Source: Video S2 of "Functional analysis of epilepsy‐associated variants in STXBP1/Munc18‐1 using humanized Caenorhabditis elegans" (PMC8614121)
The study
The authors made a CRISPR null allele of unc-18, the worm orthologue of STXBP1 (a synaptic exocytosis protein), then added transgenes encoding human STXBP1, either wild-type or with epilepsy-associated missense changes, and measured behaviour, pharyngeal activity and expression.

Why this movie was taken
To document the movement of one strain, most likely unc-18(ulv12) carrying wild-type human STXBP1 under the unc-18 promoter. A single worm is seen in one transmitted-light field; no fluorescent signal is shown. The study filmed worms on agar and in liquid; which applies here is not stated. 1098 frames; real frame interval and scale are not given.

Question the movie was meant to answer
How does this worm move, how often does it bend, and how are the bends distributed along the body?

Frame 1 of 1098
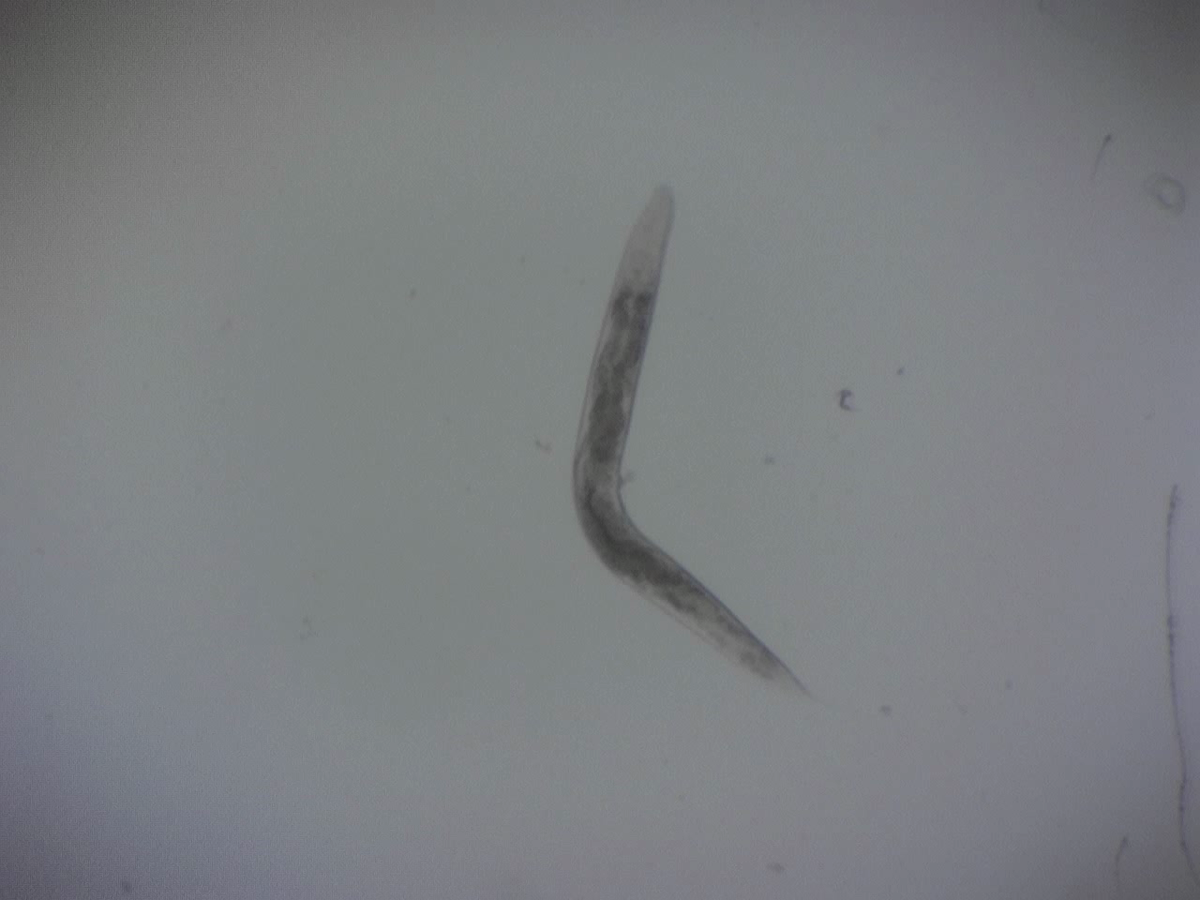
The animal is a single *C. elegans*, whose body wall muscles bend it by contracting on one side while the opposite side relaxes. Cholinergic motor neurons excite the muscle and GABAergic ones inhibit the opposing side; both depend on synaptic vesicle fusion, which needs UNC-18 to bind syntaxin and guide SNARE assembly. In other work, worms lacking UNC-18 are severely uncoordinated and nearly paralysed. The movie therefore probes whether this strain, probably carrying human STXBP1 in place of UNC-18, releases enough transmitter to produce repeated, coordinated bends.

The blunt, translucent end holds the pharynx and marks the head; the dense granules of the intestine begin behind it and run to the tapered tail. The worm now holds one deep bend near mid-body, with the head and tail halves almost straight, so muscle on the concave side is presumably shortened there and the opposite side stretched. A single C-shaped bend resembles the posture of swimming worms, whereas crawlers usually carry an S-shaped wave, and no crawling track is visible beside the body; liquid is plausible but unproven. One frame cannot separate an active stroke from a held or paralysed posture. The test is whether this bend reverses, and whether it travels along the body.

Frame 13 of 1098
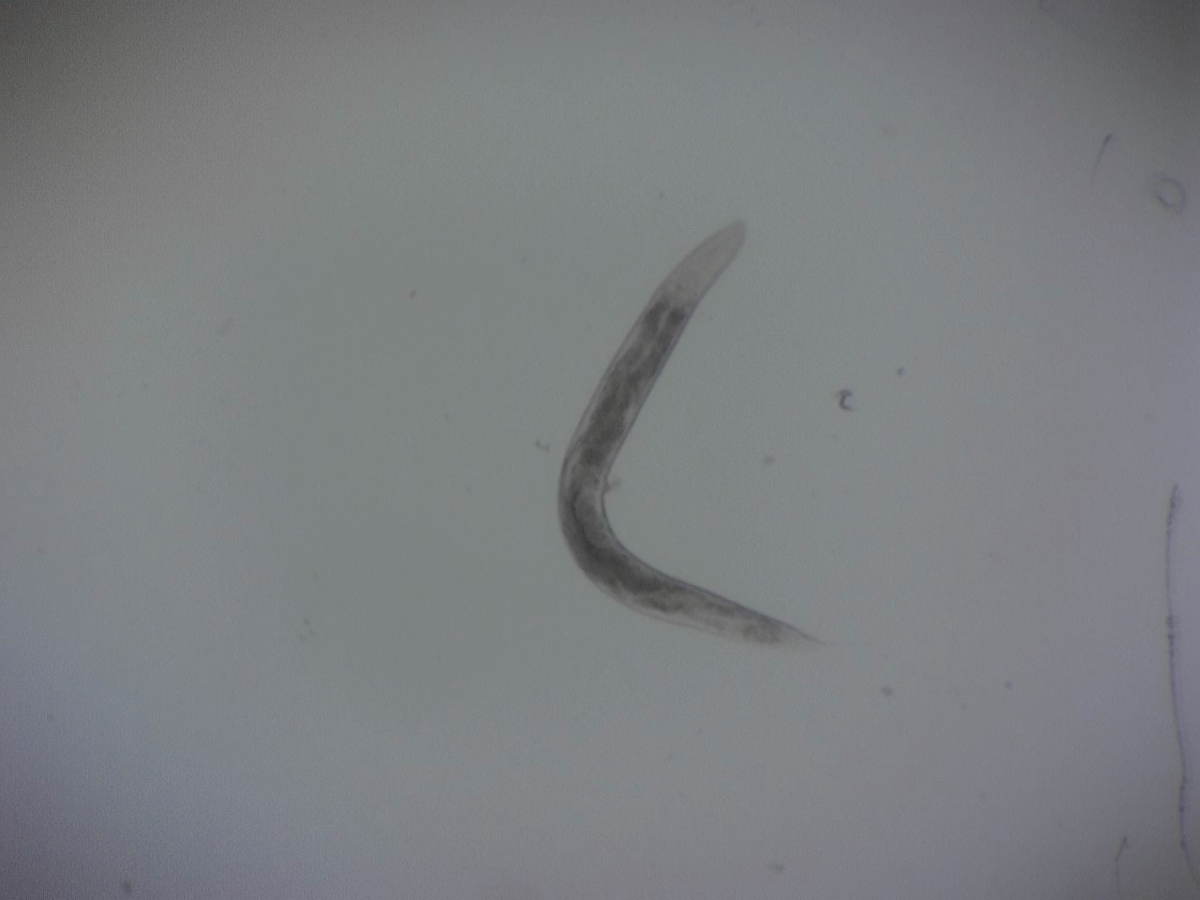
The worm is actively tightening its mid-body bend, so this animal isn't fully paralysed. Head and tail swing smoothly toward each other, narrowing the angle between the two halves by roughly 40°, while mid-body shifts slightly the opposite way. Nearby particles stay still, so flow is unlikely to be folding it. Muscle on the concave side is therefore probably shortening under cholinergic drive.

A small projection moves with the mid-body on that side; it could be the vulva, though stuck debris is possible. If it is the vulva, this is a ventral bend: VA/VB neurons would excite ventral muscle and recruit DD neurons, whose GABA relaxes dorsal muscle.

The bend has broadened a little toward the tail, and the neck now curves the same way, but its apex remains near mid-body, so no travelling wave is established. Both ends sweep sideways without a track, strengthening the case for liquid. The stroke hasn't reversed, so alternation remains untested.

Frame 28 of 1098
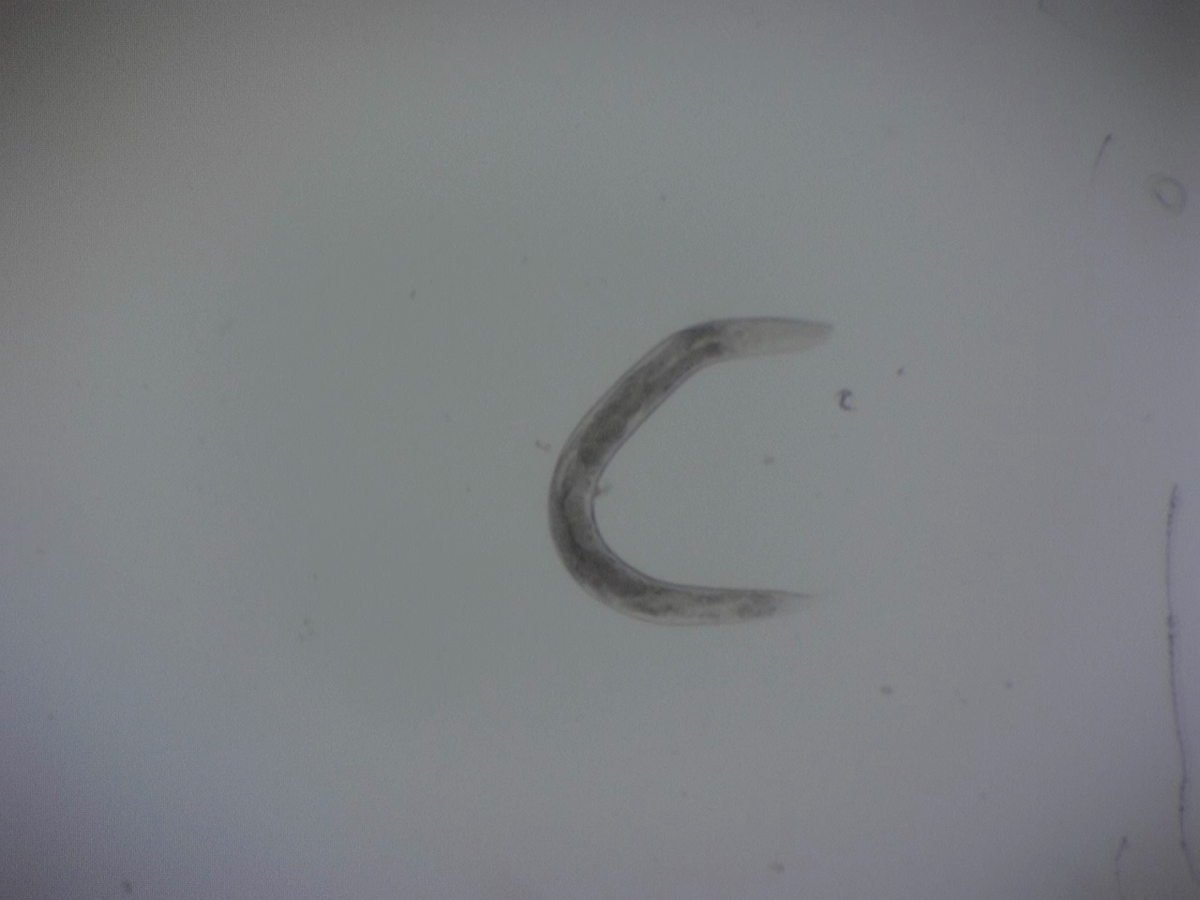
The worm is extending the same-side contraction into its neck, so one bend is becoming a deeper C rather than a reversed stroke. The head turns smoothly inward by roughly 40°. About a third of that comes from the anterior trunk swinging inward, and the rest from a new kink where the pharynx meets the intestine. The tail swings in by nearly 20°, so mid-body muscle behind the projection is also shortening further.

Neck and head muscles receive much of their input from nerve-ring motor neurons, and mid-body muscle from the ventral cord, so both circuits are probably releasing transmitter. The trunk between the two bends stays fairly straight, suggesting uneven recruitment. The mid-body bend came first, so a single wave starting at the head doesn't explain both. Yet within the neck the head turns before the trunk behind it, and the apex of the mid-body bend also moves tailward by about 5% of body length. Two bends each spreading in the forward-swimming direction fit better than one backward-swimming wave.

The projection keeps its place on the concave side, consistent with a vulva and thus a ventral bend. Alternation remains untested.

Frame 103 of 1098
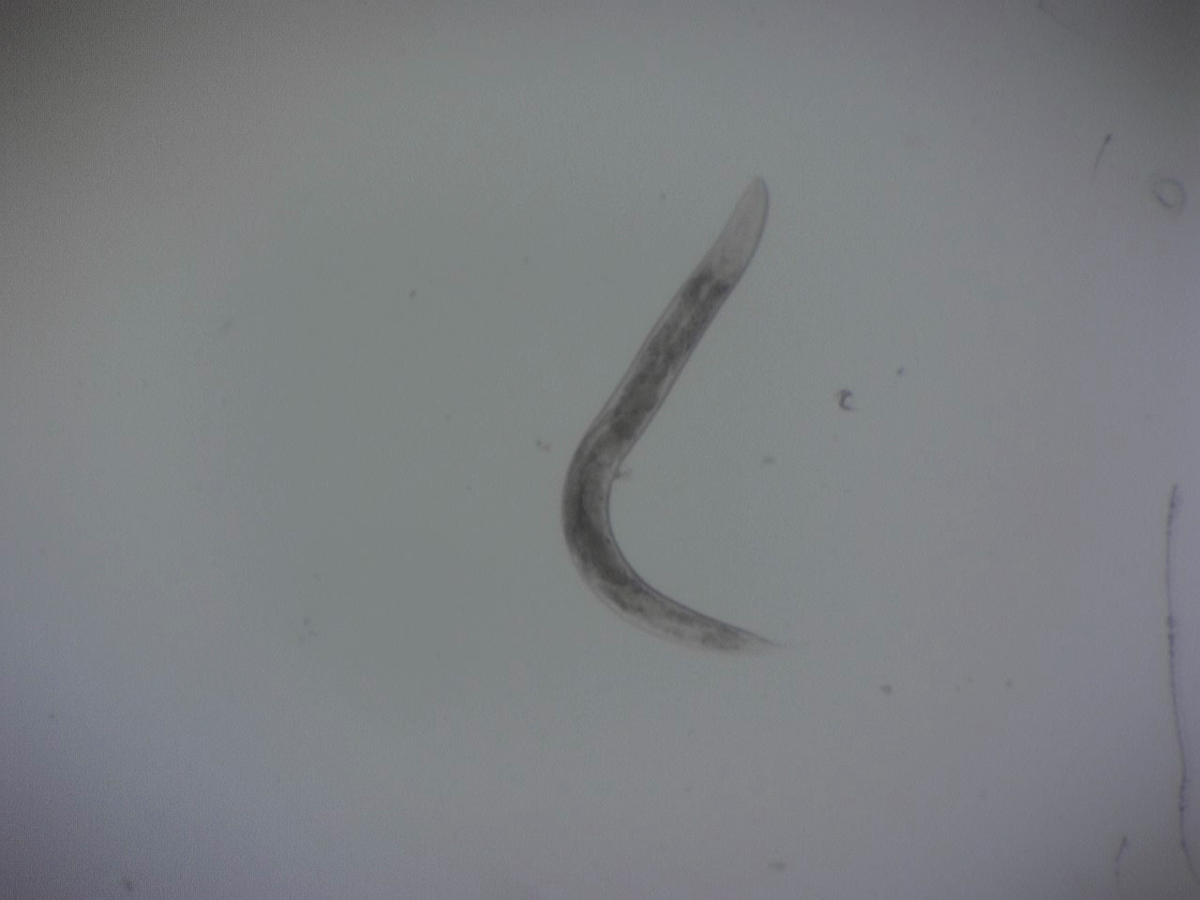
The worm is now reversing its bend from the head backward, the first sign of dorsal-ventral alternation. The inward stroke first peaked: the neck bend travelled tailward into the previously straight anterior trunk and merged with the mid-body bend. The head then curled to the opposite side, and the trunk behind it straightened, swinging the head outward by about 75° from the deepest C. The mid-body keeps its original curvature, now centred well behind the projection, while the tail opens later, by roughly 30°.

This order fits propagation from head to tail, as in forward swimming. Probably head motor neurons switch sides first; then cholinergic drive and GABAergic inhibition swap along the cord, though elastic recoil of the cuticle could also help straighten the trunk. The head overlapped a particle around the turn, so touch-evoked withdrawal is possible, but the particle didn't move and contact is uncertain. The mid-body hasn't yet reversed, so a complete alternating cycle remains undemonstrated.

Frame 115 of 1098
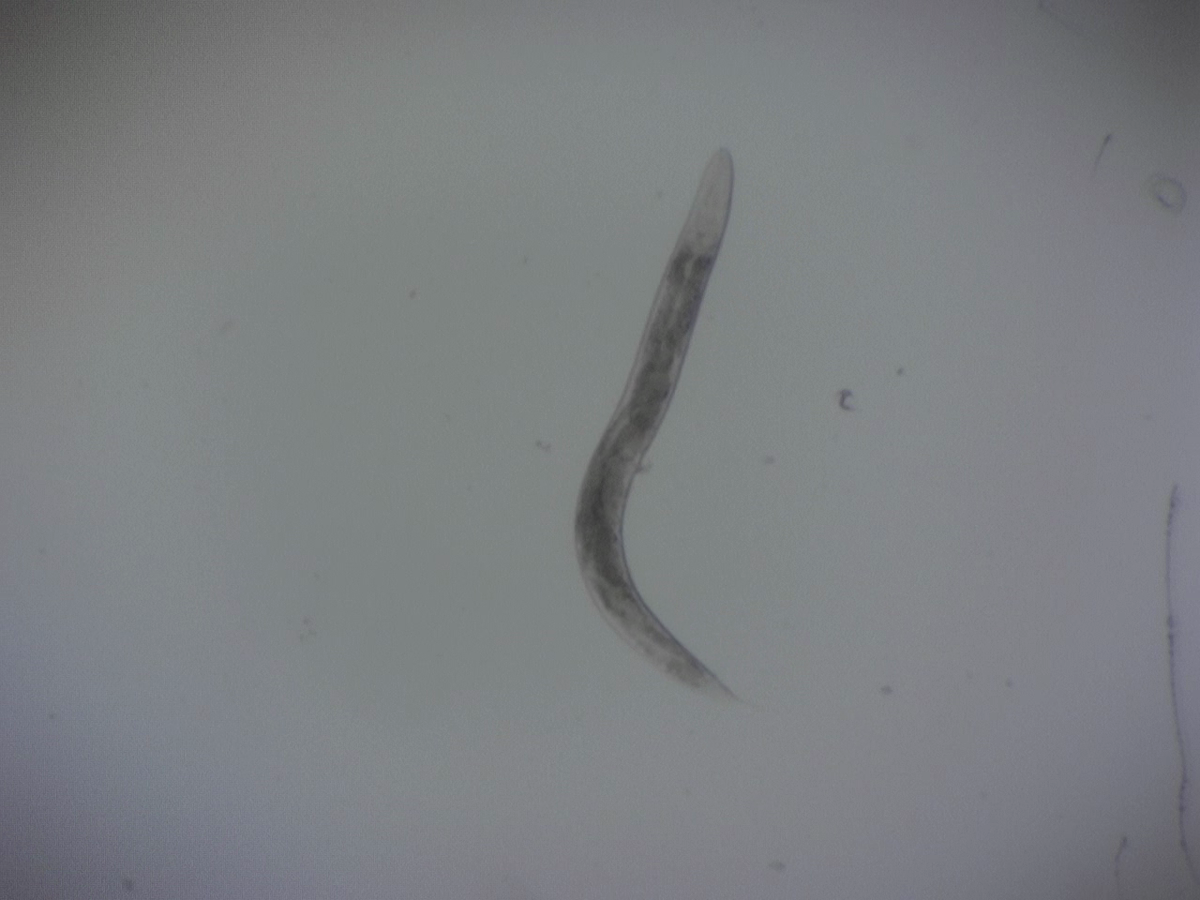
The worm is letting go of its mid-body bend from the front, so the unbending that began at the head is moving toward the tail. The trunk ahead of the projection swings outward by about 15° and the tail by nearly 20°, opening the C steadily. The bend's apex slips a short way farther behind the projection, which supports head-to-tail propagation.

If the concave side is ventral, DB neurons are probably beginning to excite dorsal muscle along the anterior cord while VD neurons release GABA onto ventral muscle. Waning ventral drive plus elastic recoil of the cuticle could produce the same opening, particularly as the head's outward curl doesn't deepen and even eases slightly. Mid-body moves toward the concave side as both ends swing the other way, as expected of a body unbending without a firm anchor.

Behind the projection, curvature keeps its original sign, so the mid-body is relaxing but has not reversed.

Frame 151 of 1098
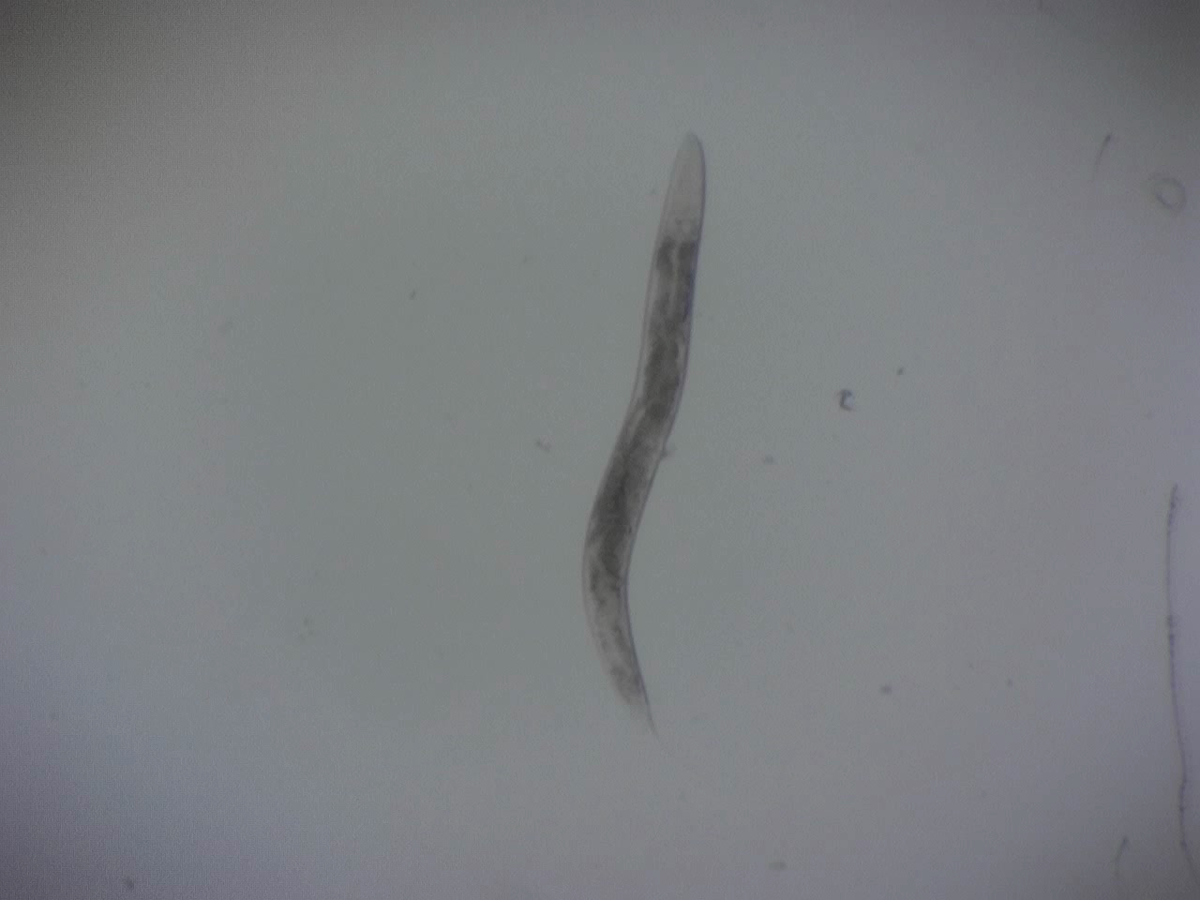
The worm is passing the reversal backward along its trunk: muscle on the original concave side is letting go, and the C is becoming a shallow S. Ahead of the projection the body now bows gently toward the projection's side, a counter-bend faintly visible before. The original bend survives only behind it, shallower and with its apex farther back. The tail swings outward by nearly 30°, the anterior trunk by only about 12°, and the head has almost stopped while the tail is still moving, again a front-to-back order.

If that side is ventral, DB excitation with VD inhibition is probably replacing ventral drive along the cord. Elastic recoil could explain much of the straightening, but wouldn't by itself readily explain opposite curvature. Neighbouring segments therefore seem coupled, though weakly bent.

The worm gains little forward ground, and the S shape weakens my posture-based argument for liquid. The posterior body hasn't reversed, so the cycle remains incomplete.

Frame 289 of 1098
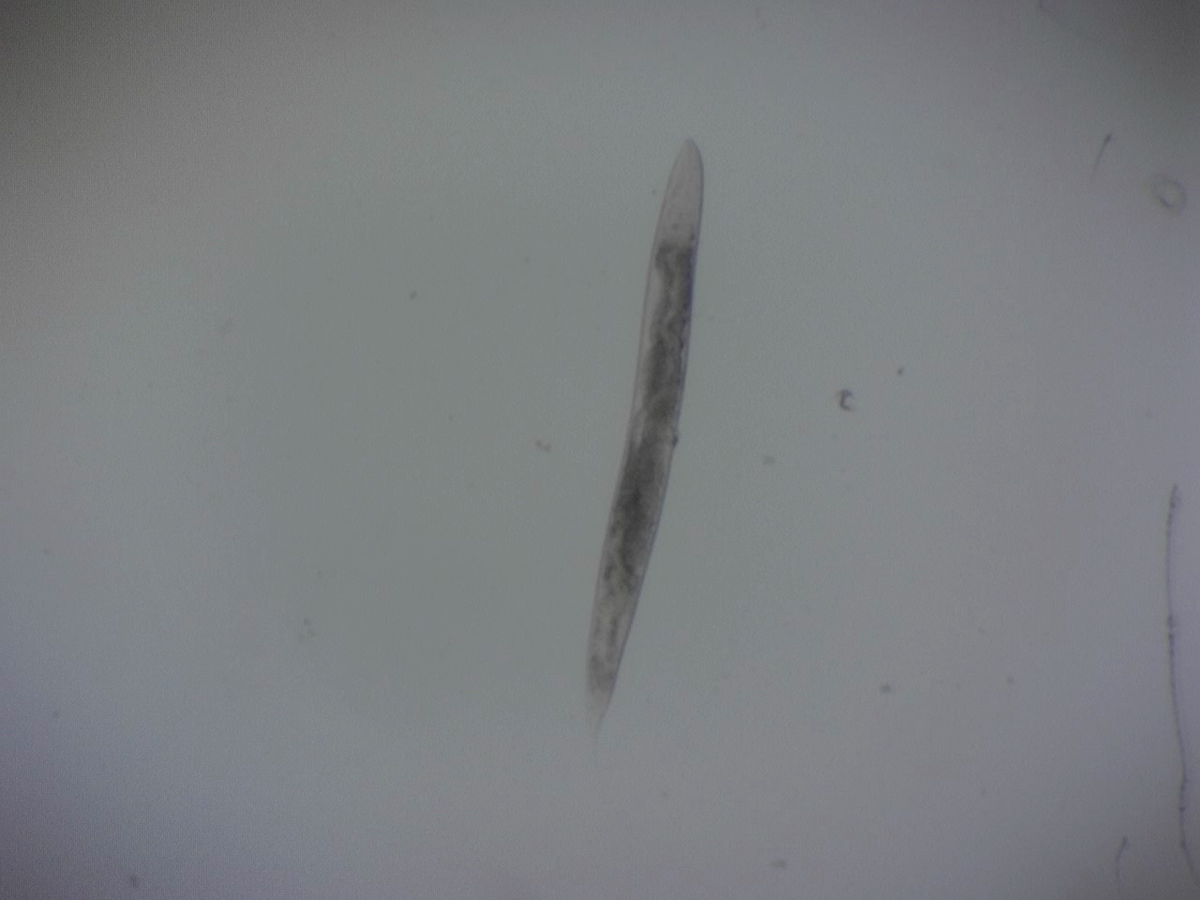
The worm lets its last bend fade and then stops: muscle behind the projection relaxes, and no strong counter-bend replaces it. Over the first half of the interval the tail swings out by roughly 30°, quickly at first and then slowing, while the head and anterior trunk barely turn. The faint counter-curve ahead of the projection weakens from about 12° to 7° as it smears back behind it. The body is then almost straight and stays so for the rest of the interval.

A decelerating return to near-straight fits waning cholinergic drive on the concave side plus elastic recoil of the cuticle better than a strong DB/VD switch. The front-to-back order therefore reached the posterior body mainly as relaxation, with at most a dying trace of the opposite bend, so full alternation did not occur.

The animal gains no forward ground. In other work, wild-type worms in liquid thrash almost continuously, about 120 times a minute, and unc-18 mutants far less (PMC7606450). If this is liquid, the pause suggests weak or intermittent motor drive and makes the unc-18 null strain a real possibility. On agar, a spontaneous pause would be less telling. Stillness alone cannot separate failed transmitter release from a quiet motor circuit.

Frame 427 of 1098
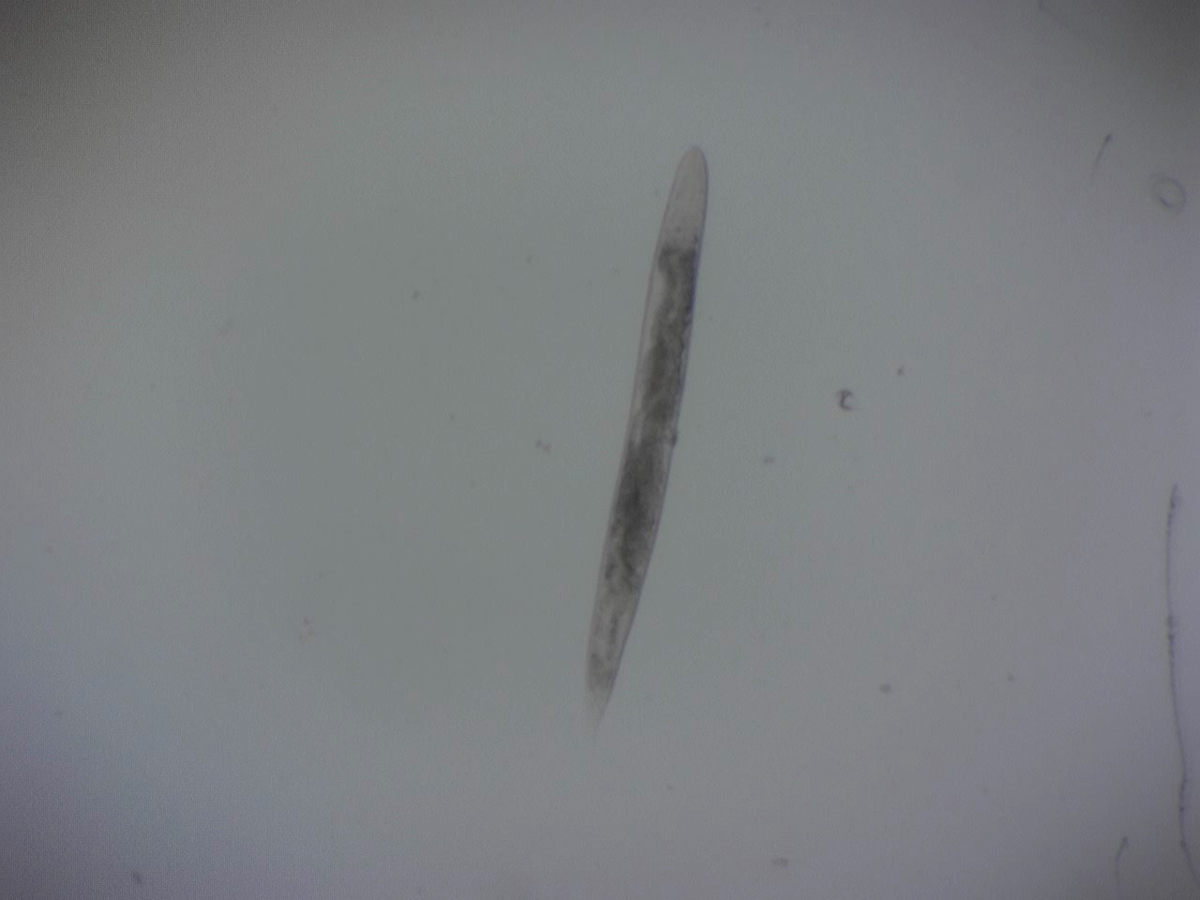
The worm stays at rest, making no new bend; the pause now lasts roughly as long as the earlier bend and release combined. Dorsal and ventral body wall muscle must therefore be producing nearly balanced tension, because the trunk stays almost straight and its trace of an S only flattens slightly.

The one change is small and mostly late: the head tip draws back toward a nearly stationary mid-body by about 1–2% of body length, more than the front of the intestine does, while neighbouring particles stay put. Both sides of the head and neck may be shortening weakly together, but a slight tilt out of the focal plane would look the same, so this isn't firm evidence of renewed motor drive.

The longer pause adds to the case for sparse motor output, but the earlier active bend shows that the muscle can contract. It still cannot separate poor transmitter release from a quiet circuit or identify the strain. The body doesn't drift either, so it is probably resting against a surface, whether in liquid or on agar.

